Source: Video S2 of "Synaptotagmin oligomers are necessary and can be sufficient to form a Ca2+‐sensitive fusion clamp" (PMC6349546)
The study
The authors use a cell-free system of purified proteins and lipids to test how the calcium sensor Synaptotagmin1 (Syt1) and its ability to oligomerize affect vesicle fusion. Small vesicles are added from above to a suspended bilayer containing t-SNAREs (Syntaxin1/SNAP25) and PIP2, which spans 5 µm holes in a chip, and are imaged from below by confocal microscopy at 37 °C.

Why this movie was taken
It is the example for vesicles carrying the v-SNARE VAMP2 plus wild-type Syt1; other movies show vesicles without Syt1 or with the F349A mutant. Red is presumably ATTO647N-PE, a fluorescent lipid in the vesicle membrane; a vesicle at the bilayer appears as a spot, and in this assay fusion would appear as a burst followed by rapid loss of signal as the lipid spreads. The bilayer itself is not visibly marked. Single panel, with a printed clock in seconds that appears to run from 190 to 678, about 1 s per frame. No scale is given. The caption does not say whether calcium is added during the movie.

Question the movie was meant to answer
How does a vesicle carrying wild-type Syt1 behave at the bilayer over time, in position and in brightness?

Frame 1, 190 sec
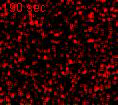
The system is a minimal rebuild of the synaptic release machinery. VAMP2 on a small vesicle can zip with Syntaxin1 and SNAP25 on a suspended bilayer, pulling the two membranes together, while Syt1 on the vesicle binds the bilayer's PIP2 and the t-SNAREs. From other work, Syt1 also assembles into ring-like oligomers through its C2B domain, and these are thought to hold partly zippered SNAREs in a clamped state until calcium makes the C2 loops insert into the membrane and breaks the ring. The experiment asks whether a vesicle with wild-type Syt1, able to oligomerize, arrives, stays put and remains intact, or instead drifts along the fluid bilayer or fuses, spilling its labelled lipid.

At 190 s no vesicle can be identified as docked. The lipid-label channel shows only scattered specks of similar, low contrast across the whole field, with none standing out as a compact, dominant spot, and a single frame cannot show whether any persists. Most are probably detector noise under stretched contrast, perhaps with some vesicles passing through the focal plane from the solution above. This is best read as a baseline before stable capture; a docked vesicle should be a spot that holds its brightness from frame to frame.

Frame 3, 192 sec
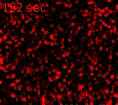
No vesicle has yet been captured by the bilayer: the specks of lipid label rearrange completely between 190, 191 and 192 s, and none keeps its place or brightness from one second to the next. A vesicle held by Syt1 on PIP2 or by partly zipped VAMP2–t-SNARE pairs should stay in the focal plane and give a recurring spot, even if it slid along the fluid membrane.

This supports the earlier reading that most specks are detector noise. Vesicles diffusing freely in the solution above could add to it, since a particle tens of nanometres across would probably cross the focal plane in well under a second, but these frames cannot separate the two. Nor is there a fusion event, because no bright spot existed whose lipid could burst and spread. The bilayer therefore still appears to be waiting for its first lasting contact, and these seconds say nothing yet about clamping.

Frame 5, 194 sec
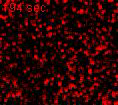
The bilayer still holds no vesicle at 194 s: the specks of lipid label reshuffle again through 193 and 194 s, and even the brighter clusters are gone or replaced a second later, so nothing behaves like a particle tethered by Syt1 on PIP2 or by VAMP2 paired with the t-SNAREs. There is likewise no burst and spread of lipid that would mark a fusion.

Five consecutive seconds without a recurring spot extend the baseline and suggest that capture in this small area is infrequent, probably limited by how often a vesicle diffuses down to the membrane, though a vesicle too dim to rise above the noise cannot be excluded. The absence of fusion says nothing about the Syt1 clamp, because a clamp can only be tested once a vesicle has docked.

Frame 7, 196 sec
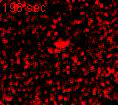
A vesicle has probably just reached the bilayer. At 196 s a compact patch of lipid label, clearly larger and brighter than the surrounding specks, lies near the middle of the field, where 194 and 195 s showed only noise, so arrival took about a second or less. That speed fits a small vesicle diffusing down from solution. First contact would probably be made by Syt1 binding PIP2 or by VAMP2 beginning to pair with the t-SNAREs, but the frame cannot tell which.

The patch is ragged and wider than tall, with a separate lower fringe, perhaps because the vesicle was still moving while the confocal scanned it line by line. A vesicle merely passing through focus would look the same, so docking needs the spot to recur. Nothing yet indicates fusion: no docked spot preceded this signal, although a burst immediately on contact can be excluded only by seeing whether the label stays compact.

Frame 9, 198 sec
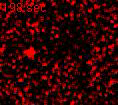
The vesicle has probably docked and stopped moving. Between 196 and 197 s it shifted about a quarter of the field toward one side, then at 198 s it recurs in essentially the same place, as a compact spot still far brighter than the background. If the faint darker disc behind it is the 5 µm hole, that shift is about 1.8 µm within one second, and both positions lie inside the suspended bilayer. This is about what a vesicle on a few mobile tethers in a fluid membrane would cover, though drifting just above the membrane, or a second vesicle replacing one that left, cannot be excluded.

An abrupt stop suggests many attachments forming at once, probably several Syt1 copies on PIP2 and the t-SNAREs, perhaps helped by Syt1 oligomers and VAMP2 pairing. Two matching positions one second apart are only a first sign of arrest.

The label stays concentrated, with no burst and spread, so the vesicle appears unfused. It is too early to call it clamped.

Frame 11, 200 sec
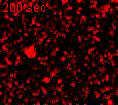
The vesicle is now convincingly docked and held in place. The compact lipid-label spot recurs at 199 and 200 s where it sat at 197 and 198 s, shifting by less than its own width, while the surrounding specks keep reshuffling. This strengthens the reading of 197 s as the moment of arrest. Lipids and single membrane proteins in a fluid bilayer typically diffuse about a micrometre or more in a second, so a lone mobile tether would probably let the vesicle wander. Several Syt1 contacts with PIP2 and the t-SNAREs, possibly organised by oligomers, could create enough drag to stop it. Sticking to the chip at the hole's rim is unlikely, because the spot lies over a micrometre inside the faint disc that is probably the hole; a defect within the bilayer is not ruled out.

The vesicle also remains unfused, with no burst or spreading label, although near-saturated display could hide a partial lipid loss such as hemifusion. From related work with the same assay, vesicles carrying VAMP2 without Syt1 stay mobile and mostly fuse with a half-time of about 1 s, while those with wild-type Syt1 are either mobile and delayed or immobile and clamped, depending on VAMP2 copy number [PMC7220375]. Three seconds of immobility already looks like the clamped behaviour but does not yet establish it.

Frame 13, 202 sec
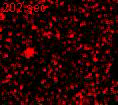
The docked vesicle stays held and intact, with no visible change of state. Its compact lipid-label spot recurs at 201 and 202 s within a small fraction of its own width of the 200 s position, so the arrest that began at 197 s has now lasted about five seconds. Its outline changes from second to second, but no more than noise would produce, so there is no sign of the vesicle deforming or its lipid draining away.

The lack of drift argues further against a single tether sliding in the fluid membrane, and favours either many Syt1 and SNARE contacts acting together or a fixed obstacle in the bilayer. If VAMP2 has begun pairing with the t-SNAREs, which this label cannot show, zippering has not led to visible full fusion. That fits a Syt1 clamp, but slow or incomplete SNARE assembly would look the same. No second vesicle has docked: the other bright specks do not persist.

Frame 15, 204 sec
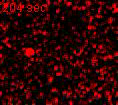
The docked vesicle stays held and unfused, with no visible change of state. Its compact lipid-label spot recurs at 203 and 204 s in the same place, and its slightly altered outline is within the noise, so the arrest has now lasted about seven seconds.

If the faint dark disc is the 5 µm hole, the vesicle's position scatters by only a few hundredths of a micrometre from second to second, which noise alone could produce. Even if its attachments slowed it to a tenth of normal lipid diffusion, it would be expected to wander about a micrometre or more in this time. The vesicle therefore seems nearly immobile rather than just slowed, which fits many Syt1 and SNARE contacts, though a defect in the membrane would do the same. The label shows no burst or loss, so a stable, possibly clamped vesicle remains the best reading.

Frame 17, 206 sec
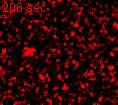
The docked vesicle remains held and unfused, with no visible change of state. Its lipid label recurs in the same place at 205 and 206 s, extending the arrest to about nine seconds. The patch is rounded at 205 s and more ragged at 206 s, but this is within the second-to-second noise and gives no evidence that the membrane is deforming or its lipid is escaping.

From other work, SNARE zippering is fast once VAMP2 and the t-SNAREs are properly engaged, so a wait this long suggests something is holding the vesicle before full fusion. That could be a Syt1 clamp on partly zipped SNAREs, or Syt1 holding the vesicle on PIP2 before any SNARE pairs have formed. The lipid label cannot separate these, and one vesicle without a comparison cannot show that Syt1 is responsible. No second vesicle has docked; the other bright specks do not persist.

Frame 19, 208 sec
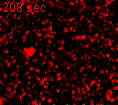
The docked vesicle stays held and unfused, with no visible change of state. Its compact lipid-label spot recurs at 207 and 208 s, so the arrest has now lasted about eleven seconds. It sits slightly off its position at 207 s and is back at 208 s, a shift well below its own width that could be localisation noise or slight give in the tethers, but is not sustained drift.

The vesicle has not detached either. From other work, the polybasic patch of Syt1's C2B domain binds PIP2 electrostatically, and a single such contact is probably short-lived. Lasting attachment therefore suggests several contacts that rebind before all let go, or VAMP2–t-SNARE pairs, which rarely come apart once zippered. Neither is visible here, and sticking to a membrane defect remains possible. A streak of label elsewhere at 208 s has no counterpart at 207 s, so it is not evidence of a second docking.

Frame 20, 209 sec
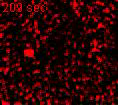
The docked vesicle stays held and unfused, with no visible change of state. Its compact lipid-label spot recurs at 209 s where it sat at 208 s, with a slightly different outline that is within the noise, so the arrest has now lasted about twelve seconds.

What this persistence means depends on calcium, which the caption does not specify. From other work, calcium-bound Syt1 drives vesicle fusion far faster than this wait, so an intact vesicle would be expected if calcium has not yet been added, whether it is clamped on partly zipped SNAREs or only tethered to PIP2.

No second vesicle has docked. The streak seen at 208 s is gone, which supports reading it as noise or a passing particle, and the irregular cluster of label that appears across the field from the vesicle at 209 s is new and would have to recur to count as an arrival.

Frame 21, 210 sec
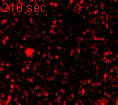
The docked vesicle stays held and unfused, with no visible change of state. Its compact lipid-label spot recurs at 210 s within a small fraction of its own width of the 209 s position, so the arrest has now lasted about thirteen seconds.

Between 209 and 210 s the background specks lose about a third of their brightness across the whole field within one second, and the vesicle appears about a fifth dimmer at the same moment. A change shared by the whole field comes from the imaging or compression, so it does not show lipid leaking from the vesicle through a hemifused stalk, nor can it be used to argue that the label is retained.

No second vesicle has docked. The cluster across the field at 209 s has broken up, leaving only a thin, fainter remnant, so it was probably noise or a passing particle, and its disappearance is not evidence of fusion.

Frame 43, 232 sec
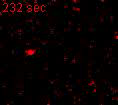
The docked vesicle stays held and unfused through 232 s, so its arrest has now lasted about 35 seconds. Its compact lipid-label spot recurs in the same place at every second, with outline changes but no directional drift. Over this time, even attachments slowed to a tenth of normal lipid diffusion would probably let it wander a distance comparable to the 5 µm hole. Its anchorage is therefore probably a set of Syt1 and SNARE contacts in which some hold while others rebind, or a fixed membrane defect.

The spot is still strong at 228 s, then slightly weaker at 232 s, a small change that noise or compression could produce and that no burst accompanies. Bleaching or partial lipid loss would have to show as a lasting decline.

The background specks fade in blocky steps to a small fraction of their earlier brightness by about 221 s. This is a change in the image, probably compression, and does not show vesicles leaving the solution.

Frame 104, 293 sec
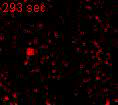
The docked vesicle stays held through 293 s, but its lipid label disappears completely for three consecutive seconds. The spot is thin at 252 s and strong again at 262 to 268 s, then absent at 269, 270 and 271 s. It is back at 272 s, ragged at first, and by 275 s it is as strong as in the 220s. It returns to within about 0.05 µm of where it was, scaling by the hole.

Fusion would have drained this label into the bilayer for good, and bleached dye would not recover, so neither explains the gap. Detachment and replacement by another vesicle is possible but would need a landing on almost exactly the same point within seconds. The background over the hole and the chip also weakens during the gap and strengthens after it. The suspended membrane therefore probably left the focal plane briefly, and one vesicle probably stayed anchored throughout, now for about 96 seconds.

An intact vesicle after this long fits a stable Syt1 clamp or PIP2 tethering without productive SNARE zippering, and the label cannot tell these apart. A bright patch at 283 s, about 1.4 µm from the vesicle, lasts a single second, so it is at most a passing vesicle.

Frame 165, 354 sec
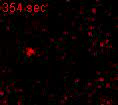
The docked vesicle stays held and unfused through 354 s, so its arrest has now lasted about 157 seconds. Its lipid label is present at every second and always in the same place, so the vesicle is not creeping along the bilayer. It does dim gradually, by roughly a quarter in peak brightness from about 300 to 354 s. The background over the hole falls over the same period, so a slow loss of focus is the likeliest cause. Bleaching or a slow lipid leak through a hemifused stalk could also contribute, and only a later recovery would exclude them.

If fusion were a random event with a constant rate, surviving this long would make an average wait much below about 50 seconds unlikely for this vesicle. That points to a substantial barrier, either Syt1 restraining partly zipped SNAREs or a vesicle whose VAMP2 never engaged productively.

A bright patch near the vesicle at 313 s is absent at 312 and 314 s. It may be noise or a vesicle making contact for less than about two seconds; no second vesicle stays.

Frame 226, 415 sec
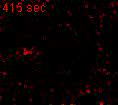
The vesicle's site still holds label through 415 s, about 218 seconds after arrest, but the signal now becomes weak and unsteady. The dimming continues from about 360 s, and after about 370 s the spot is broader, roughly half its earlier peak brightness and different from second to second. It is weak at 374 and 384 s, partly recovers at 395 s, is essentially absent at 403 s, returns at 405 s and is thin at 415 s, each time at the same site.

Label that returns has not drained into the bilayer, so full fusion does not explain this. A blurred, fainter spot, with the background fading over the hole but hardly changing over the surrounding chip, suggests the suspended membrane slowly leaving the focal plane. A vesicle loosening on its tethers, or vesicles exchanging at a sticky site, would also flicker, but neither would dim the rest of the hole.

From other work, resting hippocampal boutons fuse a vesicle about every 50 seconds on average [PMC11063817], shared among several primed vesicles, so each probably waits minutes. This vesicle's wait is approaching that range, which suits a durable Syt1 clamp, though PIP2 tethering without SNARE engagement would look the same.

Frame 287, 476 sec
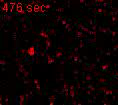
The docked vesicle is probably still held and unfused at 476 s, about 279 seconds after arrest. Its lipid label stays weak, broad and intermittent until 464 s, sinking to background at 445 and 464 s, and then recovers to nearly its earlier strength between 465 and 469 s, within about 0.1 µm of the old site.

The abrupt recovery is not a vesicle regaining lipid. The background over the hole more than doubles at the same time and the outline of the hole appears to shift, so the focus probably changed, either through refocusing or movement of the membrane. This makes the long dim spell a focus effect and argues against a slow lipid leak or heavy bleaching, because the label that returns is about as bright as before. It does not prove that one vesicle was present throughout, since the site could not be followed through the dimmest seconds, but return to one point favours it.

Whatever restrains this vesicle, whether a Syt1 clamp or PIP2 tethering without SNARE engagement, shows no sign of weakening. The more numerous specks at 476 s came with the same change and are not evidence of new arrivals.

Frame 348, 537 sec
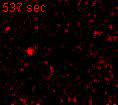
The docked vesicle stays held and unfused through 537 s, about 340 seconds after arrest, while other vesicles come and go around it. Its label is compact and strong throughout, apart from brief thinning at 506 s, so the restraint on fusion still holds, whether from a Syt1 clamp or from PIP2 tethering without SNARE engagement.

A second spot, probably another vesicle, lies beside it at 480 s and about half a micrometre further off at 481 s. Two separate patches at 482 s are gone a second later. It could have been a mobile vesicle crossing the bilayer; whether it left or fused cannot be told at one frame per second. The docked vesicle did not move, so the two did not share an anchor.

A third spot recurs in most seconds from 487 to 526 s at the field edge, half out of view. It wanders along the edge over about a micrometre, so it behaves like one mobile vesicle held near a membrane for about 40 seconds. It lies about a micrometre outside the probable rim of the hole, over the chip. It therefore says nothing direct about fusion with the suspended bilayer, and it may simply have moved out of view. Its wandering does show that the imaging can record mobility, which makes the docked vesicle's stillness more convincing.

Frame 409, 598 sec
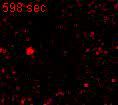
The docked vesicle stays held and apparently unfused through 598 s, so its arrest has now lasted about 401 seconds. Its lipid label is strong and in the same place at every second, with no lasting change in brightness and no marked dip. This steadiness makes one continuously held vesicle more convincing than a series of vesicles replacing each other.

If fusion had a constant rate, surviving this long would make an average wait much below about two minutes unlikely. However, this vesicle may have been chosen as an example because it stayed, so it cannot give the rate for the population. A Syt1 clamp and PIP2 tethering without SNARE engagement both remain possible.

Other bright patches in this interval last only a second or so. The streak at 588 s and the small spot at 598 s near the field edge far from the vesicle lie outside the probable rim of the hole and are not there continuously in between, so neither is evidence of docking on the suspended bilayer.

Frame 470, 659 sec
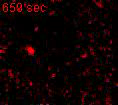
The docked vesicle stays held and apparently unfused through 659 s, so its arrest has now lasted about 462 seconds. Its lipid label is strong and in the same place throughout, apart from a one-second weakening at 657 s that recovers at once, and stretches in different directions without net drift. This further favours one continuously held vesicle over a series of replacements.

Position and fusion state are separate questions: Syt1 binding PIP2 could immobilise a vesicle without clamping its SNAREs. The F349A mutant, which destabilises Syt1 oligomers, is the informative comparison. In later work with the same assay and few VAMP2 copies per vesicle, wild-type Syt1 alone gave stably clamped vesicles, whereas about 85% of docked F349A vesicles fused spontaneously [PMC7220375]. That makes oligomers a likely part of the restraint here, although this vesicle alone cannot show it.

A bright patch beside the docked vesicle at 608 s is gone at 609 s, so it is at most a passing vesicle, and the docked vesicle does not move with it.

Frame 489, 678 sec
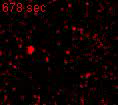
The docked vesicle is still held and apparently unfused when the movie ends at 678 s, about 481 seconds after its arrest. Its lipid label stays strong and in the same place from 659 to 678 s, while the other specks do not persist. Its apparent position now is within about 0.1 µm of where it stopped, if the dark disc is the 5 µm hole.

This is the behaviour expected of wild-type Syt1 anchoring a vesicle through many contacts and clamping its SNAREs. In related work with this assay, immobile vesicles still unfused after an initial 10 minutes were counted as clamped, and the steady lipid label of docked vesicles was taken as evidence against hemifusion [PMC7220375]. This vesicle is observed for about eight of those minutes, and the near-saturated display makes its own brightness a weaker test of hemifusion. The movie alone cannot exclude PIP2 tethering without SNARE engagement, or a membrane defect holding the vesicle. A true clamp must also be releasable: if calcium made such vesicles fuse promptly, they would have been fusion-ready and restrained rather than inert. No release is seen here, and whether calcium was present is unknown.

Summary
VAMP2 on the vesicle can zip with Syntaxin1/SNAP25 on the suspended bilayer, while Syt1 binds PIP2 and the t-SNAREs. From other work, Syt1 oligomers are thought to hold partly zippered SNAREs short of fusion until calcium releases them.

From 190 to 195 s no vesicle was held. At 196 s a vesicle probably arrived as a bright, compact patch; by 197 s the label had moved about 1.8 µm, and then it stopped for the remaining 481 s, well inside what is probably the 5 µm hole, over a micrometre from its rim. (Distances take the faint dark disc behind the vesicle as the hole.) The label vanished for three seconds at 269–271 s, and grew weak, blurred and intermittent from about 360 to 464 s, sometimes sinking to background. Each time it returned to within about 0.1 µm at nearly its earlier strength, while the background over the hole changed with it. Loss of focus is therefore likelier than lipid loss. No burst followed by lasting loss occurred. Many Syt1 and SNARE contacts probably anchor the vesicle, although a defect in the bilayer could also hold it.

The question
In position, a vesicle carrying wild-type Syt1 arrives, stops within about a second and stays nearly immobile: its second-to-second scatter is only a few hundredths of a micrometre when in focus. In brightness, the answer is partial. The signal dips and recovers without permanent loss, which excludes full fusion of a single persisting vesicle, but a near-saturated display, compression and the unreadable seconds could hide modest loss, hemifusion or an exchange of vesicles.

The companion movies give the contrast. The vesicle without Syt1 is visible in only three frames (0.30–0.60 s), moving between them, before it disappears; the mobile F349A vesicle shifts in every frame and then vanishes. This fits related work, where vesicles without Syt1 fuse with a half-time of about 1 s and, at low VAMP2 copy number, wild-type Syt1 clamps vesicles while about 85% of F349A vesicles fuse [PMC7220375]. This movie itself does not show that Syt1 oligomers cause the arrest, because it has no SNARE readout and no known calcium step.

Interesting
1. The vesicle may be captured in two steps: it travels about 1.8 µm in one second, as a loosely tethered vesicle could, and then stops. This could mean a loose first contact followed by recruitment of more Syt1 contacts. Confidence is low to moderate, since two vesicles could be involved. Tracking at tens of milliseconds while varying PIP2 and Syt1 copy number, with F349A for comparison, would test it.

2. The label disappears and returns at one point. Focus loss is likeliest, because the background over the hole changes too; exchange of vesicles at a sticky site is much less likely. Confidence in focus loss is moderate. A labelled bilayer to report focus, raw intensities and vesicles in two dye colours would settle it.

3. Mobility may depend on where and how a vesicle is bound. A probable vesicle at the field edge wanders over about a micrometre from 487 to 526 s, apparently over the chip outside the hole, and another seems to cross the bilayer beside the held vesicle at 480–481 s without staying. Some vesicles may thus make too few contacts to be arrested. Confidence is moderate that the edge spot is a mobile vesicle and low for the crossing. A wider field, faster frames and dwell times with PIP2 or t-SNAREs omitted would test it.

